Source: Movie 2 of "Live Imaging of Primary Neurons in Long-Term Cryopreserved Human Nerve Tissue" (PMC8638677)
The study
The authors take colonic biopsies from patients undergoing screening colonoscopy, dissect out the submucous plexus (a nerve layer with small ganglia of neurons and glia), freeze it under different conditions and for different periods, and use calcium imaging and staining to test the state of the neurons after thawing.

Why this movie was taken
It is an example recording of one colonic submucous ganglion, frozen in medium with 8% DMSO, stored in liquid nitrogen and thawed. The movie caption says three months of storage, but the figure legend links Movie 2 to the one-year sample, so the storage time is unsure. The tissue is loaded with the calcium dye Fluo-4 (greyscale, brighter when calcium rises), which can load both neurons and glia. Widefield imaging, 20x water-dipping lens, 2 Hz for 1 min; clock at top left. High-K+ Krebs solution (75 mM), a depolarising stimulus, is applied locally from a pipette between 20 and 30 s, marked "hK" below the clock. Scale bar 20 µm.

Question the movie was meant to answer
Does Fluo-4 fluorescence in the ganglion change during the recording, and if so, when and in which cells?

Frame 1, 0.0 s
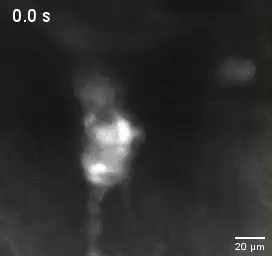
A human submucous ganglion is a small cluster of neurons wrapped by enteric glia and joined to its neighbours by nerve strands; in the gut wall these circuits control secretion and local blood flow. This one is about 70 µm long, with several closely packed cell bodies and a thin strand, probably an interganglionic fibre bundle, leaving one end.

A healthy neuron pumps calcium out and keeps its cytosolic level very low. High K⁺ will collapse the potassium gradient, depolarise the membrane and open voltage-gated calcium channels, so a prompt Fluo-4 rise would show that a thawed neuron still has a polarised membrane, working channels and a calcium gradient. Glia could also brighten, more likely indirectly, through transmitters released by neurons.

At this point the tissue is unstimulated. Cells in the ganglion's core already hold much more Fluo-4 signal than those at the end opposite the strand, and one rounded area between them stays dark. If the dye was loaded as its usual ester, this retention suggests that at least some cells have active esterases and fairly intact membranes. The brightest cells may have taken up more dye, sit in better focus, or carry raised resting calcium from freeze-thaw injury; one frame cannot separate these, nor tell neurons from glia.

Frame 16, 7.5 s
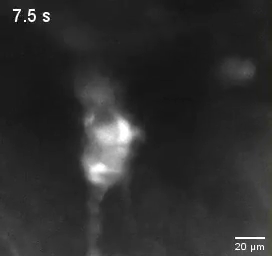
The ganglion stays at rest. No cell shows a calcium transient before the stimulus: the two brightest areas, the moderately bright cell bodies between them and the dim end all keep their relative Fluo-4 levels through 7.5 s, and the strand does not light up either. The small changes in texture inside the cells are within image noise and compression.

A spontaneous burst of spikes would probably have let in enough calcium to brighten a cell for a second or more, so bursting here is unlikely; single action potentials could still pass unseen in widefield at 2 Hz. The steadiness also means the bright cells were not caught in a brief transient at the start. Their signal is a standing one, from dye load, focus or lastingly raised calcium, and there is no sign that the cells are rapidly losing dye. This quiet baseline does not show that the neurons are excitable; it gives the level against which a high-K⁺ response can be judged.

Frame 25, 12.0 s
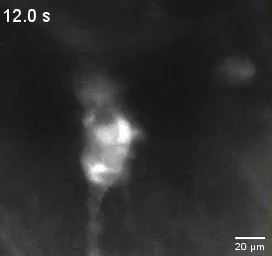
The ganglion is still at rest, now for 12 s, and no cell shows a calcium rise. The two brightest areas, the cell bodies between them and the outgoing strand all hold their Fluo-4 levels, and the dark rounded area stays dark. Cell borders look crisper from about 11 s, but this happens across the whole picture at once, as a change in video compression would, so it is not evidence of swelling, movement or dye redistribution.

The longer baseline makes a slow calcium climb in the bright cells less likely. A cell with a badly leaking membrane would probably drift, either brightening as calcium floods in or fading as dye escapes, though 12 s would miss a slow leak. Steady cells could be healthy and silent, or injured and settled at a raised calcium level. Only the response to high K⁺, still 8 s away, can begin to tell these apart.

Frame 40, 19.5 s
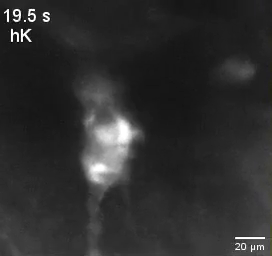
The ganglion remains at its resting calcium level as the high-K⁺ period begins. The "hK" mark is on at 19.5 s, but no cell has brightened: the two brightest areas, the cell bodies between them, the dim end and the strand all hold the Fluo-4 level they had at 12 s to within about 1%, and the dark rounded area stays dark. The quiet baseline therefore covers nearly 20 s, with no spontaneous transient and no clear drift.

It is too early to call this a failed response. Once potassium reaches a neuron, depolarisation and calcium-channel opening take milliseconds, and Fluo-4 follows almost as fast. The slower step is probably delivery, because solution from the pipette must displace the Krebs around the ganglion and diffuse between glia and packed cell bodies. The ganglion's stillness does not show whether the stream has arrived, because a thin blank edge that already comes and goes before the mark suggests the pictures were aligned afterwards, which would hide small shifts. Excitable neurons should brighten within the next few seconds.

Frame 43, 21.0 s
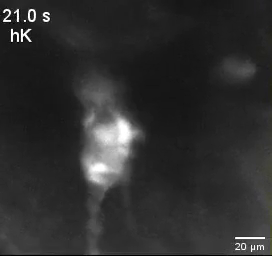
The ganglion responds: calcium rises in it 1.5 s after the high-K⁺ mark first appeared. At 20.0 s it is still at its resting Fluo-4 level and at 20.5 s barely above it, but by 21.0 s it is about 4% brighter as a whole, while the empty tissue beside it hardly changes. The step is uneven. A small area on the flank below the brightest cell gains about 12%, the ganglion's rim, the strand pole and the main strand 7 to 8%, the cell bodies in the middle, the second strand and the dim end about 4%, and the upper cell body 2%.

The most likely cause is that potassium has now reached the cells and depolarised them, opening voltage-gated calcium channels. A focus change would mainly move light around within the ganglion, whereas here nearly every part gains together. At least some of the thawed cells therefore still have a membrane potential to lose, working calcium channels and a calcium gradient.

The rise is hard to see by eye because it sits on a high standing signal. The very brightest areas are near the display's white limit, so their gain of only 1 to 2% is an underestimate. Neurons, their fibres and glia may all contribute.

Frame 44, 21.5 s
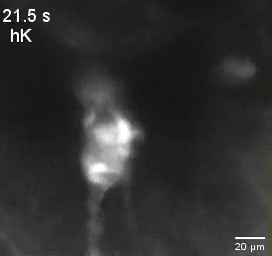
Calcium keeps climbing throughout the ganglion, about 2 s into the high-K⁺ period. In the half second to 21.5 s the flank area reaches about 19% above rest, the rim, strand pole and main strand about 10%, the second strand nearly 9%, the cell bodies in the middle 6% and the upper cell body 3%. Most of the ganglion has passed half of the level it gains by 21.5 s within a single frame, as expected when voltage-gated channels open together once potassium arrives.

The strands brighten as well as the cell bodies. Nerve fibres carry calcium channels too, so depolarised axons would do this, but glia along the strands could contribute.

The separate faint patch outside the ganglion is now about 7% up, slightly behind the ganglion's core. Its cells are probably also exposed to the potassium. The dark rounded area gains about 5%, less than the rim around it, and could be receiving out-of-focus light from its neighbours.

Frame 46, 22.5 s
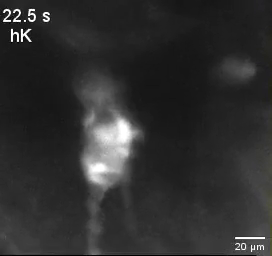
The ganglion's calcium rise is slowing towards a plateau, about 3 s into the high-K⁺ period. At 22.5 s the flank area stands about 23% above rest, the rim 14%, the main and second strands 12 to 13%, the strand pole 11%, the cell bodies in the middle 7% and the upper cell body only 3%. Many channels have probably opened and started to inactivate by now, while pumps and exchangers begin to match the entry that continues.

The upper cell body changes least. It could be less excitable, or its high standing signal, near the top of the display range, could make a similar rise look small.

Out-of-focus tissue toward the edge of the field, away from the ganglion, now begins to brighten, by about 2%. It starts more than a second after the ganglion, which fits potassium still spreading outward from the pipette or a slower kind of cell. The thin blank edge flickers as it did before the stimulus, so it says nothing about the stream.

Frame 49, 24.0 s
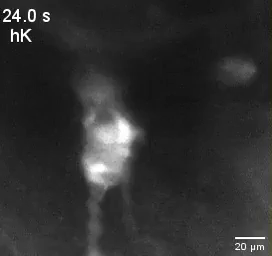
The ganglion holds raised calcium about 4.5 s into the high-K⁺ period. The whole ganglion stays about 7% above rest from 22.5 to 24.0 s, with the flank area near 23 to 26%, the rim 13 to 14% and the cell bodies in the middle near 7 to 8%. A sustained level means that calcium entry and removal have come roughly into balance while potassium is still present. In enteric neurons entry can pass through N-, P/Q-, L- and R-type channels (PMC5403822), and those that inactivate slowly could keep it going.

The main strand goes on rising, to about 17%, and so does the separate faint patch, to about 13%, although part of their step at 24.0 s comes with a texture refresh of the whole picture. The out-of-focus tissue at the edge of the field reaches about 5%.

The upper cell body stays only 2 to 3% up. Glia could contribute to any of these rises, but nothing here separates them from neurons.

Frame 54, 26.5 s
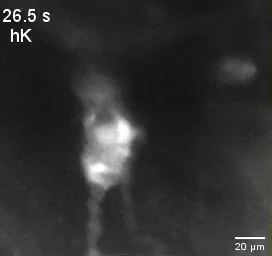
The ganglion holds its calcium plateau about 7 s into the high-K⁺ period. From 24.0 to 26.5 s it stays about 7% above rest as a whole: the flank area near 24 to 26%, the main strand 18%, the second strand 16%, the rim and the strand pole 14 to 15%, the cell bodies in the middle 8% and the dim end 8 to 9%. The strand pole's fuller look is therefore part of a shared response that began several seconds earlier, and not a separate late event.

The second strand and the separate faint patch still climb slightly, and the out-of-focus tissue at the edge of the field reaches about 7%. These parts lie farther out, so potassium may be reaching them later, or their cells may respond more slowly.

Sustained depolarisation is expected to keep calcium high while potassium remains. The plateau also shows that the responding cells are not simply leaking, since uncontrolled entry would be expected to keep climbing.

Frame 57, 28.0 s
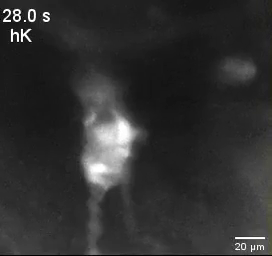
The ganglion's calcium plateau continues about 8.5 s into the high-K⁺ period. From 26.5 to 27.5 s it remains about 7% above rest, with the flank area near 25%, the strands 16 to 19%, the rim and strand pole 14 to 15% and the cell bodies in the middle 8%. At 28.0 s most bright structures gain a further 1 to 4% in the same frame, including tissue outside the ganglion; a flicker of the picture explains that better than a new burst of calcium entry.

The out-of-focus tissue at the edge of the field is the main part still rising, to about 9% by 27.5 s. The ganglion itself has stopped climbing, so entry through slowly inactivating channels is probably balanced by pumps and exchangers.

The tip of the small projection beside the brightest cell also starts to brighten and round out. This could be a membrane bleb, slight swelling or a shift of that process into focus, and need not be a calcium signal.

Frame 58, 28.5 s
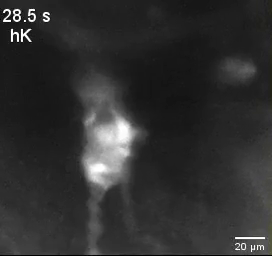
The ganglion still holds raised calcium about 9 s into the high-K⁺ period. By 28.5 s it is about 7% above rest again, the level of its plateau before the one-frame jump at 28.0 s: the flank area near 25%, the strands 18 to 19%, the rim and strand pole 13 to 14%, and the cell bodies in the middle 8%. Pumps could not plausibly have cleared calcium from every structure at once within half a second, so the jump was probably a flicker.

The upper cell body has slipped to about 2% above rest and its very bright neighbour is back at its resting level, while the rest of the ganglion holds. Weak calcium entry that is already failing, a slight focus change or bleaching could each cause this, and the near-white display makes these two cells the poorest witnesses.

No cell abruptly loses its dye, so there is no sign of membranes rupturing during the application. Keeping dye and raising calcium together are stronger evidence of working cells than dye retention alone.

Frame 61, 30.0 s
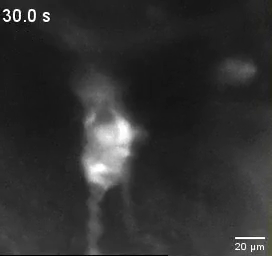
The high-K⁺ application has ended with the ganglion's calcium still raised. The "hK" mark is on at 29.5 s and gone at 30.0 s, and across that change the ganglion stays about 7% above rest: the flank area at 24 to 27%, the main strand 19%, the second strand 17%, the rim and strand pole 14%, the cell bodies in the middle 9% and the dim end 9%. The out-of-focus tissue at the edge of the field reaches its highest level, about 11%.

This is what a depolarised ganglion should do until potassium is washed away. In fresh human submucous neurons the same stimulus, 10 s of 75 mM K⁺, gave Fluo-4 peaks of about 3.6% in the responding neurons (PMC5565316). The two cannot be compared closely, because this movie's contrast may have been stretched.

Recovery is the next test. Cells with working pumps and exchangers should bring calcium down over the following seconds, starting once potassium clears, whereas injured cells could stay high.

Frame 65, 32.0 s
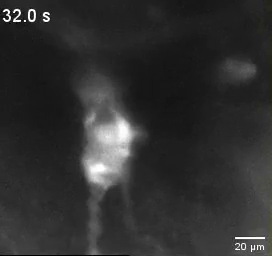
The ganglion begins to recover within 2 s of the high-K⁺ mark disappearing. From 30.0 to 32.0 s its overall rise falls from about 7% to below 6%. The rim drops from 14 to about 12%, the strand pole from 14 to 12%, the flank area from 24 to 22% and the cell bodies in the middle from 8.5 to about 7%. The upper cell body is back at its resting level or slightly below it.

Potassium is probably washing out, so the membranes repolarise, the calcium channels close and pumps and exchangers start to win. That recovery needs energy and an intact membrane, so it adds to the evidence that responding cells function after thawing.

The main strand has hardly begun to fall, at about 18%, and the out-of-focus tissue at the edge of the field holds near 11%. Potassium may linger there, or these cells may clear calcium more slowly. No new cell brightens late.

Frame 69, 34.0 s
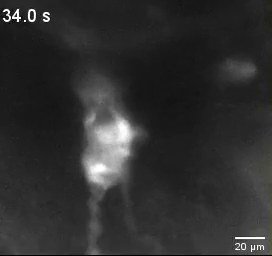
The ganglion clears calcium steadily to 34.0 s, about 4 s after the high-K⁺ mark disappeared. Its overall rise is down to about 4.5%: the rim to 8%, the strand pole to 10%, the cell bodies in the middle to 6%, the dim end to 6% and the flank area to 19%. The strands have now joined the fall, the main one to about 15% and the second to 13%.

This gradual decline starts soon after the stimulus and is shared by separate structures, as expected when pumps and exchangers remove calcium from repolarised cells. The background beside the ganglion stays level, so bleaching or a change of illumination cannot account for it.

The separate faint patch and the out-of-focus tissue at the edge of the field fall too, to 9 to 10%. No structure begins a fresh rise that would mark a late glial response, although glia brightening together with the neurons could not be told apart.

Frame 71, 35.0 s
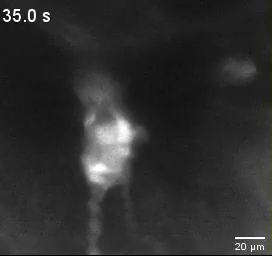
The ganglion goes on recovering to 35.0 s, about 5 s after the high-K⁺ mark disappeared. Its overall rise is now about 3%: the rim at 6%, the strand pole at 7%, the main strand at 11%, the second strand at 10% and the cell bodies in the middle at 3%. At least half of the peak response has therefore gone from many of the cell bodies and the rim.

Part of the drop at 35.0 s comes as a step, with cell borders sharpening and grain appearing across the background, as at about 11 and 24 s. Compression had probably held back some of the fading and then released it, so the step's exact timing is not biological. The recovery itself is real, because the same structures were already falling smoothly before the step.

The flank area stands out by staying about 18% above rest. It may clear calcium more slowly than its neighbours, or may be still depolarised.

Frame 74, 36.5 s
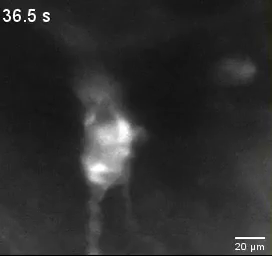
The ganglion's calcium continues toward rest at 36.5 s, about 6.5 s after the high-K⁺ mark disappeared. The whole ganglion is a little over 2% above its resting Fluo-4 level, with the rim and strand pole at about 6%, the cell bodies in the middle at 3%, the main strand at 10% and the second strand at 9%. The separate faint patch and the out-of-focus tissue at the edge of the field have fallen to about 5%.

The recovery is unequal. The cell bodies and rim have lost more than half of their gain, the strands lag, and the flank area still stands near 18%. Fibres may clear calcium more slowly, or potassium may leave the strands later.

The upper cell body now sits about 2% below its resting level and looks patchier. It was already dimming slightly before the stimulus, so slow bleaching, or a slight focus change, is a better reading than calcium falling below normal.

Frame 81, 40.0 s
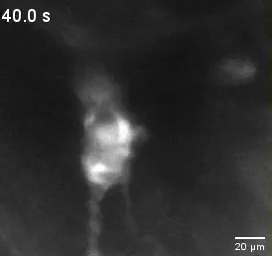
Most of the ganglion is close to rest by 40.0 s, 10 s after the high-K⁺ mark disappeared. The whole ganglion is about 1 to 2% above its resting Fluo-4 level, with the cell bodies in the middle at about 1%, the dim end 1%, and the rim and strand pole 4 to 6%. The separate faint patch and the out-of-focus tissue at the edge of the field are down to 2 to 3%. The upper cell body stays about 2% below rest.

A near-complete return within 10 s fits cells that repolarise and export the calcium they took in, although they cannot be said to be free of injury. The strands still hold 7 to 9% and the flank area about 16%, so recovery is not finished everywhere.

No new rise marks a separate glial response. Its absence is weak evidence at this stage, because in mouse submucous ganglia delayed glial responses, seen after nerve stimulation with VPAC2 receptors blocked, took about 20 s to begin (PMC5403822).

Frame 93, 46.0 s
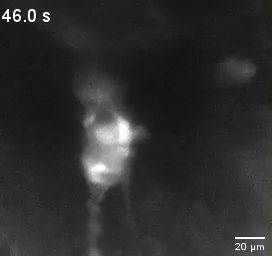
The ganglion is nearly back at rest at 46.0 s, 16 s after the high-K⁺ mark disappeared. The cell bodies in the middle, the dim end, the separate faint patch and the out-of-focus tissue at the edge of the field are within about 1% of their resting Fluo-4 levels. The rim and strand pole keep only 2 to 3%, the second strand about 4% and the main strand about 5%.

The flank area remains the exception, at about 13% above rest. It had the largest response, so it had the most calcium to remove, but it has also lost a smaller share of its gain than most neighbours.

At 46.0 s grain returns across the background, about 11 s after the last such change, and the main strand drops by several per cent in that frame. A regular compression refresh probably released fading that had been held back. The upper cell body's sharper outline in the same frame is not swelling. No cell shows the late climb of calcium overload.

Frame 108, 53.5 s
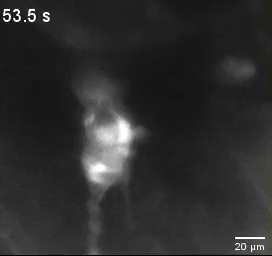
The ganglion is essentially at rest at 53.5 s, 23.5 s after the high-K⁺ mark disappeared. The cell bodies in the middle, the strand pole, the dim end and the separate faint patch are within about 1% of their resting Fluo-4 levels, and the rim within 3%. The main strand stays about 5% up and the second strand about 4%, little changed since 46.0 s, while the flank area has eased to about 11%.

The upper cell body loses the sharper outline it had at 46.0 s, which fits compression or a slight focus change better than swelling or calcium entry.

Most responding cells have therefore completed a calcium rise and recovery, as neurons with working calcium channels and pumps would. No cell shows late overload or abrupt dye loss, and no separate late rise marks a glial wave. The flank area's slow recovery may mean weaker calcium removal, or a cell type with slower signals.

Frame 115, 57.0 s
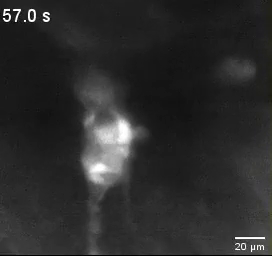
The ganglion stays near its resting calcium level to 57.0 s, 27 s after the high-K⁺ mark disappeared. At 56.5 s the cell bodies in the middle, the strand pole and the dim end are within about 1% of rest, the rim 3%, the second strand 2% and the main strand about 4%. The flank area is still the slowest part, about 10% above rest.

At 57.0 s the upper cell body turns grainier, with a straighter border against the cell below, and nearly everything loses 1 to 2%. The empty background dims in the same frame, 11 s after the similar step at 46.0 s, so a compression refresh, perhaps releasing slow bleaching, explains this better than a change in the cells.

With about 3 s left, this one stimulus has shown that many structures in the thawed ganglion can take up calcium on depolarisation and clear most of it. It does not show whether they could do so repeatedly, or whether their firing is normal.

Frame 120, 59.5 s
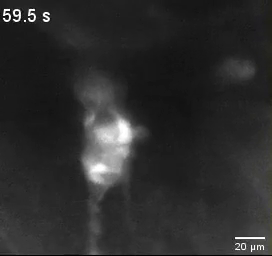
The ganglion ends the recording close to its resting calcium level. At 59.5 s the cell bodies in the middle, the strand pole, the second strand and the dim end are within about 1% of rest, the rim 2%, and only the main strand, at about 4%, and the flank area, at about 6%, remain raised. The straight edge beneath the upper cell body softens within 2 s, too little to suggest a cell moving or swelling.

Over the minute, the ganglion stayed quiet before the stimulus, brightened almost together at 21.0 s, held a plateau while high K⁺ was applied and recovered after it ended. Many thawed cells or fibres therefore kept a membrane potential, calcium channels, a calcium gradient and calcium removal. Neurons and glia cannot be separated here.

The standing brightness need not all be Fluo-4. Autofluorescent lipofuscin, which builds up in ageing neurons, could contribute to the brightest spots and dilute their response. One ganglion also cannot show how many neurons a frozen sample keeps excitable.

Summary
A submucous ganglion is a cluster of neurons wrapped by glia, part of the circuits that control gut secretion and blood flow. High K⁺ should depolarise excitable neurons and open voltage-gated calcium channels, raising Fluo-4 fluorescence; glia may follow, mainly through neuronal transmitters.

From 0 to 20 s the ganglion rested without a visible transient. The "hK" mark ran from 19.5 to 29.5 s. At 21.0 s calcium rose across the ganglion and both strands almost together, then held a plateau: about 7% above rest overall, 8 to 9% in the middle cell bodies, about 14% in the rim and strand pole, 16 to 19% in the strands and about 25% in a small area on the flank. The upper cell body gained only 2 to 3%. Signal began to fall soon after 30 s, had halved in most cell bodies and the rim by about 35 s, and was near rest by about 46 s except in the flank area and main strand. Empty background did not share the rise, and defocus would not brighten nearly every part, so a real calcium response is much the likeliest reading.

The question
Yes, Fluo-4 changes. It rises at 21.0 s, 1.5 s after the mark first appears, stays up during high K⁺, and recovers over about 15 s. The rise involves the middle cell bodies, rim, dim end, strand pole and both strands, and it is easily missed by eye because it is small against a high standing signal. The companion recording of another cryopreserved ganglion starts at the same time and reaches about 20% in its core. The thawed tissue thus keeps depolarisation-evoked calcium entry and removal. The brightest areas are near the white limit, so their small gain is an underestimate. The percentages come from a display-scaled movie and are not calibrated. Neurons, fibres and glia cannot be told apart, nor the share of neurons responding counted.

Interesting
1. The response spreads in order. The ganglion reaches half its rise at about 21.0 s, the strands at 21.2 to 21.5 s, the separate patch at about 21.7 s and out-of-focus tissue at the edge of the field at about 23.9 s. Potassium may be spreading outward, or different cells may respond at different speeds. The patch could even be a mast cell: in human submucous tissue nerve stimulation raised mast-cell calcium by a median of 8% (PMC5712982). Confidence is high in the late edge tissue, moderate in the finer order and low in any cell identity. A dye in the pipette solution, tetrodotoxin and staining for mast-cell, neuronal and glial markers would test it.

2. A spot on the flank, about 5 µm across at half height, gives the strongest rise and the slowest recovery, with about 6% left in the surrounding area at 59.5 s. It could be a glial cell, which in this tissue is smaller than a neuron and oval (PMC5712982), or part of a neuron with poor calcium removal. Confidence in the timing is high, in the identity low. Staining afterwards for HuC/D and a glial marker, and repeated pulses, would separate these.

3. The small projection beside the brightest cell becomes rounder and about 1 µm longer from about 27 s, and stays so while calcium recovers. It could be a membrane bleb or swelling after high K⁺, or a process moving into focus. Confidence is low. Z-stacks with a membrane dye and a dead-cell dye would separate these.

4. The rounded area beside the bright cells stays much darker than they do and gains only about 11%, reaching half of that later than its rim. Scattered light could explain this gain. It could be a poorly loaded neuron or a gap left by a lost cell; nuclear and HuC/D staining would show which.

